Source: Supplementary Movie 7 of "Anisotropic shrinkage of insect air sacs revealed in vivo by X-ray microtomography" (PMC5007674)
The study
The authors use fast synchrotron X-ray phase contrast microtomography to image, in 3D over time, the air-filled respiratory system in the head and prothorax of one live, mature bell cricket (Meloimorpha japonica). The untreated animal was held in a ventilated plastic container to limit body movement, in normal oxygen at room temperature. Air sacs are enlarged, flexible tracheae thought to act as bellows.

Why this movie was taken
It follows one transverse section of the air sac, slice 110 along its long (Z) axis; two other slices have their own movies. Single greyscale panel, no stain: black is lowest refractive index (air), white is highest. The large black region in the middle is the air sac; the pale surroundings are tissue. The paper describes dark areas inside the cricket as tracheae, but does not label the smaller ones here. One 3D data set every 0.5 s, 150 in all, covering 0 to 75 s; playback is 5 times real time. Detector pixel 6.5 µm; no scale bar or clock in the frames.

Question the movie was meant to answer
Does the outline of the air sac in this section change over time, and if so, where along its edge and how?

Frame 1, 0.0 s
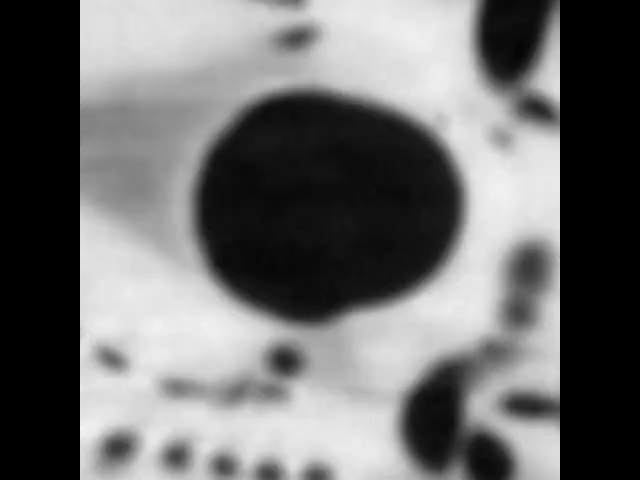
The cricket breathes through air-filled tubes that carry oxygen directly to its tissues, and this section cuts across one of their enlarged, flexible parts, an air sac in the head and prothorax. In insects generally, tracheae are stiffened by spiral cuticular ridges (taenidia), which are reduced or absent in air sacs, so the thin sac wall yields easily. The sac has no muscle of its own. Haemolymph pressure, raised by abdominal pumping or by nearby muscles, squeezes it, and it refills when the pressure drops, moving air in bulk through the tracheae and spiracles. The movie asks whether this animal's sac behaves as such a bellows, and whether its wall moves all around or only in places.

At the start the sac is open, with no sign of collapse: its lumen is wide and its wall bulges outward almost everywhere. The outline is not a perfect circle, though. The lower wall has a shallow notch, probably where adjoining tissue presses on or tethers it, and the upper left wall is slightly flattened beside a wedge of lower-index tissue whose identity I can't tell. The smaller air-filled profiles around it are probably tracheae, some perhaps other sacs. A single frame cannot show whether the sac is filling, emptying, at peak inflation or at rest.

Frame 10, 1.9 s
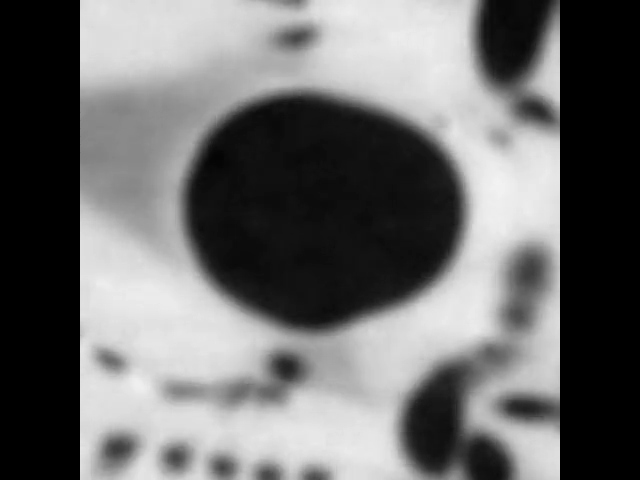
The air sac is filling further, and it does so unevenly. Its left wall pushes out into the lower-index tissue wedge and the flattened upper left stretch rounds off, while the right wall stays almost fixed. About half of this outward movement comes within the first half second, about one scan, and most of it within the first second. The wall then nearly holds, so the sac seems to approach a new pressure balance. The first frame was therefore not peak inflation.

The lower wall also descends slightly and its notch becomes shallower, as expected if rising inflation pressure, or falling haemolymph pressure, relieves an indentation. The small air tube just beneath shifts downward without clearly widening, so tissue there is being displaced too. Because the top wall hardly moves, or sinks a little, some of the descent may be bodily shift.

The yielding left side probably borders softer tissue or haemolymph, with firmer support on the right. One section cannot show whether total sac volume rose or air was redistributed along its length.

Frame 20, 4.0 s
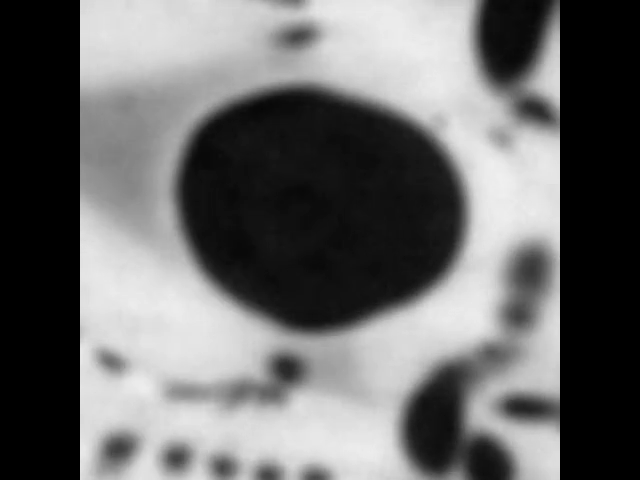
The air sac is now deformed mainly at one place, and a uniform rise in pressure no longer explains it. After a short hold, its upper right wall is first pressed slightly inward; then its rounded upper left wall is drawn into a blunt corner toward the lower-index wedge, starting by about 2.5 s. The corner is sharpest near 2.9 s, with nearly straight flanks, then rounds off by 4.0 s. Uniform inflation should round a flexible wall, so a point with taut flanks suggests a local pull through a tether, perhaps by muscle, or tissue pressing on both flanks. In the same seconds the sac shrinks by about 5% and 10% in area in the two other filmed sections, so a squeeze elsewhere along the sac, pushing air into this section, is another explanation. Movement during a scan could exaggerate the angle, but the shape spans more than one scan.

As the corner relaxes, the left wall below it bows outward, and this section ends about 6% larger in area than at 1.9 s, after a peak near 3.4 s. The lower notch is fainter and the top a little higher. The right-most wall and the tube beneath barely move, which argues against whole-body shift. The balance I inferred earlier was therefore only a pause.

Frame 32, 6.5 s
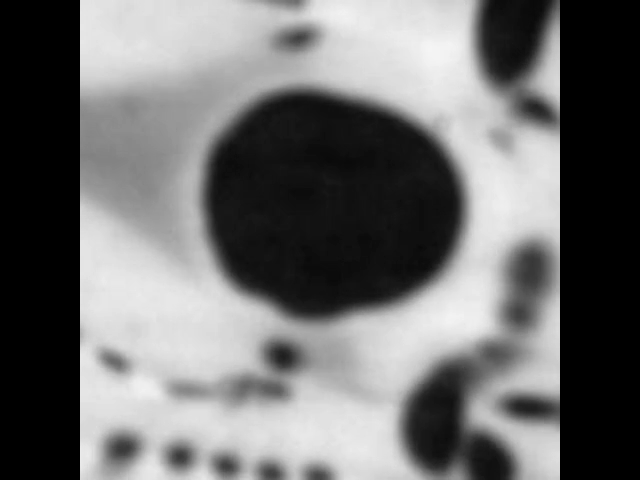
The air sac has switched from filling to emptying, the first reversal seen in this section. It holds its shape until about 4.4 s, then its left wall draws back over roughly two seconds, fastest near 5.0-5.5 s, when it moves at least as quickly as in the initial outward push. The lumen ends about a tenth narrower and slightly shorter, with the lower wall rising while the right wall and top barely move, so the same compliant side gives way in both directions. The area of the section falls by about 15%.

As the sac shrinks, the upper left wall flattens and the lower wall buckles inward on the lower left from about 5.5 s, with a fainter dent on the other side of the lowest bulge. These are much the same regions that were indented at the start, so the wall probably folds at preferred sites set by its stiffness or attachments. The lower-index tissue follows the retreating wall and the tube beneath rises without visibly narrowing. Rising haemolymph pressure, muscle pressing locally or air leaving the sac could each explain this.

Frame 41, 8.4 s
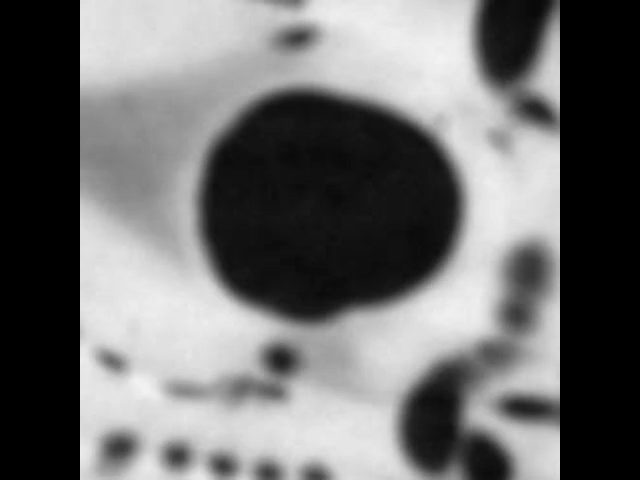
The air sac pauses in its emptied state for about 1.5 s, then begins to refill. Until about 8.0 s its outline barely changes, and the dents on both sides of the lowest bulge persist, so whatever was squeezing it was probably held rather than released at once. Between 8.0 and 8.4 s, within about one scan, the lower left dent largely opens out, the left wall moves outward and the lower wall descends with the tube beneath. The neighbouring tracheae shift slightly too, but they wobble by a similar amount between successive scans throughout, so only the widening of the sac, about 3% in area, is biologically meaningful here.

The dent on the right of the bulge deepens a little instead of opening, and the flattened upper left wall remains. The folds therefore do not open together, which suggests that the lower left wall is more compliant or less tethered. This start of refilling is no faster than the emptying before it. A pumping cycle of roughly 8 s is possible, but one reversal each way cannot establish a rhythm. A fall in haemolymph pressure or relaxation of nearby muscle could each release the wall.

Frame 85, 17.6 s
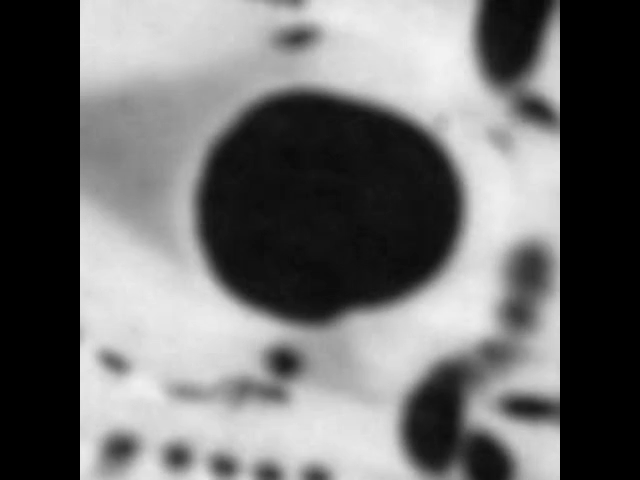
The air sac completes another fill-and-empty sequence and begins refilling, which strengthens the idea of a recurring bellows cycle of about 8-9 s. Its left wall keeps moving outward from 8.4 to about 11 s and holds near full width until 13.0 s. It then empties over about 2.5 s to a minimum near 15.9 s, and by 17.6 s it is partly refilled. Filling and emptying take similar times.

The lower left dent opens on filling and returns on emptying, while the right wall barely moves, so the same compliant region folds each time. Midway through emptying, the upper left corner returns, sharpest at 14.1 s. The upper right wall presses in slightly beforehand, and the corner then moves outward while the left wall below it keeps retreating. A wall that merely creased as it shrank should not push outward, so a local pull or a local push from displaced tissue or air is needed. The next filmed section also shrinks briefly, by about 2.5%, at that moment, as it did with the first corner.

Compared at a similar stage, the sac is about as full as at 8.4 s, suggesting reversible, elastic deformation, probably driven by periodic haemolymph pressure or muscle.

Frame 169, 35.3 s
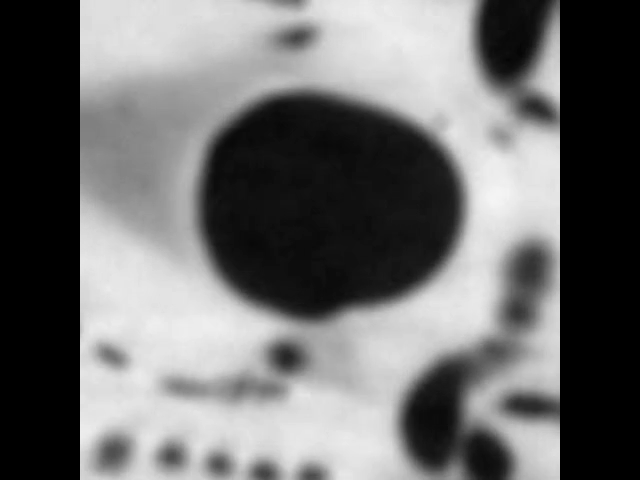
The air sac keeps working as a bellows, filling and emptying about every 8-9 s with no progressive collapse or overinflation. It fills to about 21.6 s and empties by 24.1 s. Then, while it is at its emptiest, the upper left corner appears again, at about 24.5-25.2 s, just after the upper right wall has pressed in. The corner can therefore form on an empty sac, so high inflation is not needed. From 26.9 s the sac fills to a broad maximum near 29-30 s, empties mostly by 32.1 s without a corner, stays small until 34.2 s and is refilling by 35.3 s. Its width falls by just under a tenth, almost entirely at the left wall.

The same folds recur, but in a different order each way. At similar widths, emptying at 32.1 s kinks the lower left wall, whereas refilling at 35.3 s has opened it and left a sharp notch right of the bulge. Wall shape therefore shows hysteresis, probably from a viscoelastic wall or shifting contact with neighbouring tissue. Allowing for the pumping, the row of tracheae farthest below has drifted slightly left and the tube just beneath the sac slightly right, suggesting a small posture change that leaves the pumping intact.

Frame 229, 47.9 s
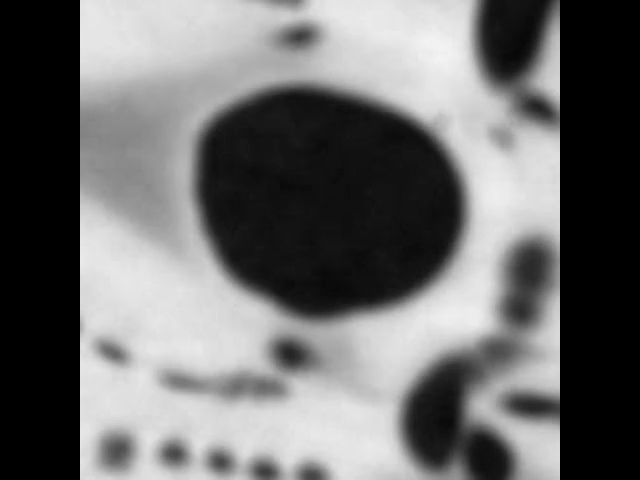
The air sac keeps its bellows cycle, and its size at 39.5 s nearly recurs at 47.9 s, consistent with a period of about 8.4 s. Refilling first completes unusually fast: the section gains about a tenth in area between 35.2 and 36.1 s while the upper left wall shoots out into a sharp corner, which rounds off by about 37 s. The sac is full until 38.6 s, empties by 40.5 s and stays small until 42.6 s. Most refilling occurs by 43.7 s, with a slight further widening to 45.8 s. The slower pumping changes the width by about 8%, again mainly at the left wall.

As the next emptying starts, the wall's parts move in opposite directions. From 46.8 to 47.2 s the upper left wall moves outward into a second sharp corner while the wall below it retreats; the lower left is still smooth and dents only by 47.9 s. One corner thus comes during filling and one during emptying, each about half a second to a second after the upper right wall has pressed in. The next filmed section shrinks by about 3-4% with each corner, so a brief squeeze passing over the sac fits, as does a local pull at the corner. Emptying again dents the lower left and refilling opens it, supporting hysteresis.

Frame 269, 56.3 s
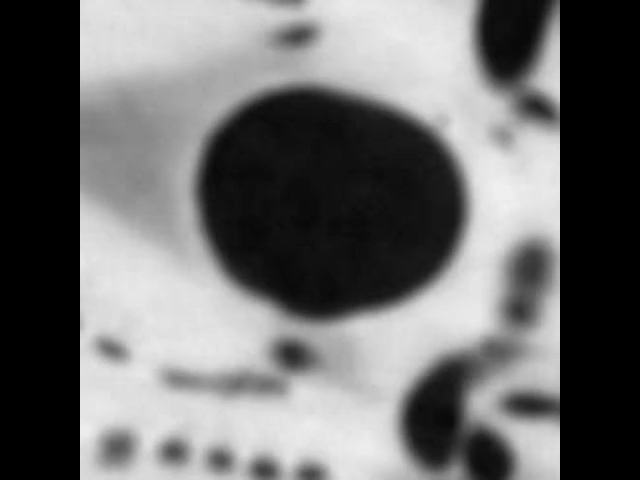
The air sac completes another fill-and-empty cycle and returns to nearly its starting width, further support for a period of about 8.4 s and for reversible, elastic pumping. It is small at 49.4 and 50.6 s, has mostly refilled by 52.1 s, then widens more slowly to a peak near 54.8 s before drawing in by 56.3 s. The width range is again about 8-9%, nearly all at the left wall.

The folding order also repeats: refilling has smoothed the lower left wall by 52.1 s while a notch remains right of the bulge, whereas emptying dents the lower left again at 56.3 s. That strengthens the case for hysteresis.

The cycle does not copy every detail. At similar widths, and with a similar lower left dent, the upper left corner that lingered at 47.9 s is absent at 56.3 s, and no corner forms in the whole cycle between. The corner is therefore set neither by sac size nor by the pumping phase alone, which points to a separate brief force, perhaps from muscle or moving tissue.

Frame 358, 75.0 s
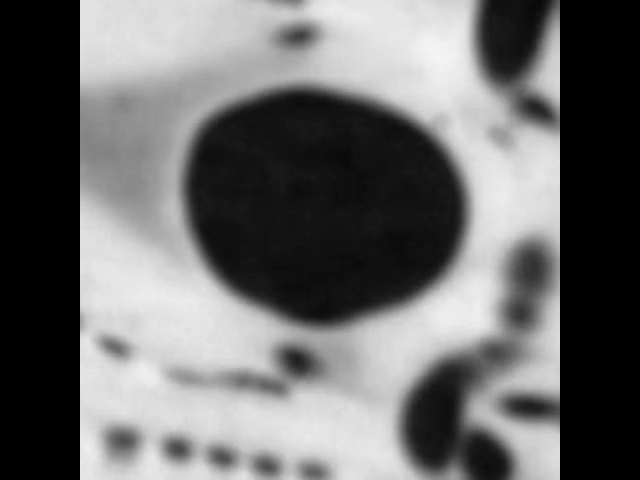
The air sac empties and refills twice more, but its rhythm is looser than I inferred. It is at a similar emptying stage at 56.3 and 66.6 s, about 10 s apart, and is still wide 8.4 s after that, so 8.4 s is not a fixed period. After a long emptied phase it refills abruptly between 60.4 and 61.3 s as the upper left corner shoots out, then stays full until about 65.5 s. From there the left wall draws in to a minimum near 69 s and refills mostly by 71.8 s, again through about 8% of its width, with the same dent and notch order.

Near full width the corner returns, beginning at 73.8 s, sharpest near 74.5 s and softening by 75.0 s, again after the upper right wall has pressed in. The section is gaining area as it forms, so creasing on collapse cannot explain this corner. The tracheae below have moved upward over this interval and the elongated one looks thinner, but both changes are gradual and began well before the corner, so they probably reflect slow tissue or posture movement, possibly across the section plane.

Overall, the outline pumps reversibly, mainly at the left and lower walls, while the right wall stays nearly fixed. Periodic pressure plus brief local forces fits best, but neither was measured.

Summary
The cricket's air sac works as a passive, flexible bellows in this section. It has no muscle of its own, so haemolymph pressure or neighbouring muscle probably squeezes it, and it refills when that force eases. From 0 to 75 s it ran through nine filled phases separated by eight emptied ones, passing half-filled on the way up near 0.1, 9, 18, 26.5, 36, 43, 52, 61 and 71 s. Intervals averaged about 8.8 s but ranged from roughly 7.5 to 10 s. Each cycle changed the width by about 8–10% and the area by about 13%. Emptying dented the lower left wall; refilling opened it while a notch remained right of the lowest bulge. The sac never collapsed, and its deformation was largely reversible, although the first filling, peaking near 3.4 s, was the largest. A brief upper left corner, seen seven times, was superimposed on this pumping. The pace deserves caution: resting field crickets pump the abdomen about once a second [PMC6863954], which one volume every 0.5 s could barely resolve, whereas a beetle pumps at about 0.09 Hz [PMC6465363], close to the rhythm here.

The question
Yes. The outline changes repeatedly, and this movie answers that clearly for this section. The left wall moves in and out most, as 0.0, 4.0 and 17.6 s and the kymograph's alternation show. The lower wall rises, falls and changes its folds: compare the notch at 17.6 s with the lower left dent at 47.9 s. The upper left flattens, rounds or forms a corner, sharp at 36.3 and 47.1 s and softening at 75.0 s. The right wall stays nearly fixed and the top moves little, apart from a slight inward press of the upper right just before each corner. The movie only partly answers how: it shows the deformation but measures neither pressure nor muscle activity, and one section cannot give sac volume.

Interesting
1. The upper left corner has its own rhythm. It peaks near 2.9, 14.1, 24.5, 36.1, 47.2, 61.3 and 74.5 s, 10–14 s apart and similarly sharp each time, in filled, emptied and transitional phases. The upper right wall dips about half a second to a second earlier, and the section at slice 180 shrinks by about 2.5–5% around every corner; slice 290 joins clearly in four, by up to 10%. A second driver, perhaps muscle or gut movement, may squeeze the rest of the sac and deform this part. Fairly sure of the separate rhythm and the link, unsure of the driver. Test: muscle recordings with 3D tracking of neighbouring tissue.

2. The wall folds differently on emptying and refilling at similar widths, in every cycle. This could reflect viscoelastic cuticle or shifting tissue contact. Fairly sure of the pattern, unsure of the cause. Test: slow pressure cycles on isolated and in-place sacs.

3. Between corners, slice 180 swings slightly the other way, widening by about 1% as this section shrinks. Some air may therefore shuttle along the sac, not only in and out of the body. Moderately sure of the opposite swing, unsure of its meaning. Test: sum the volume of the whole sac in 3D while recording haemolymph pressure and spiracle opening.

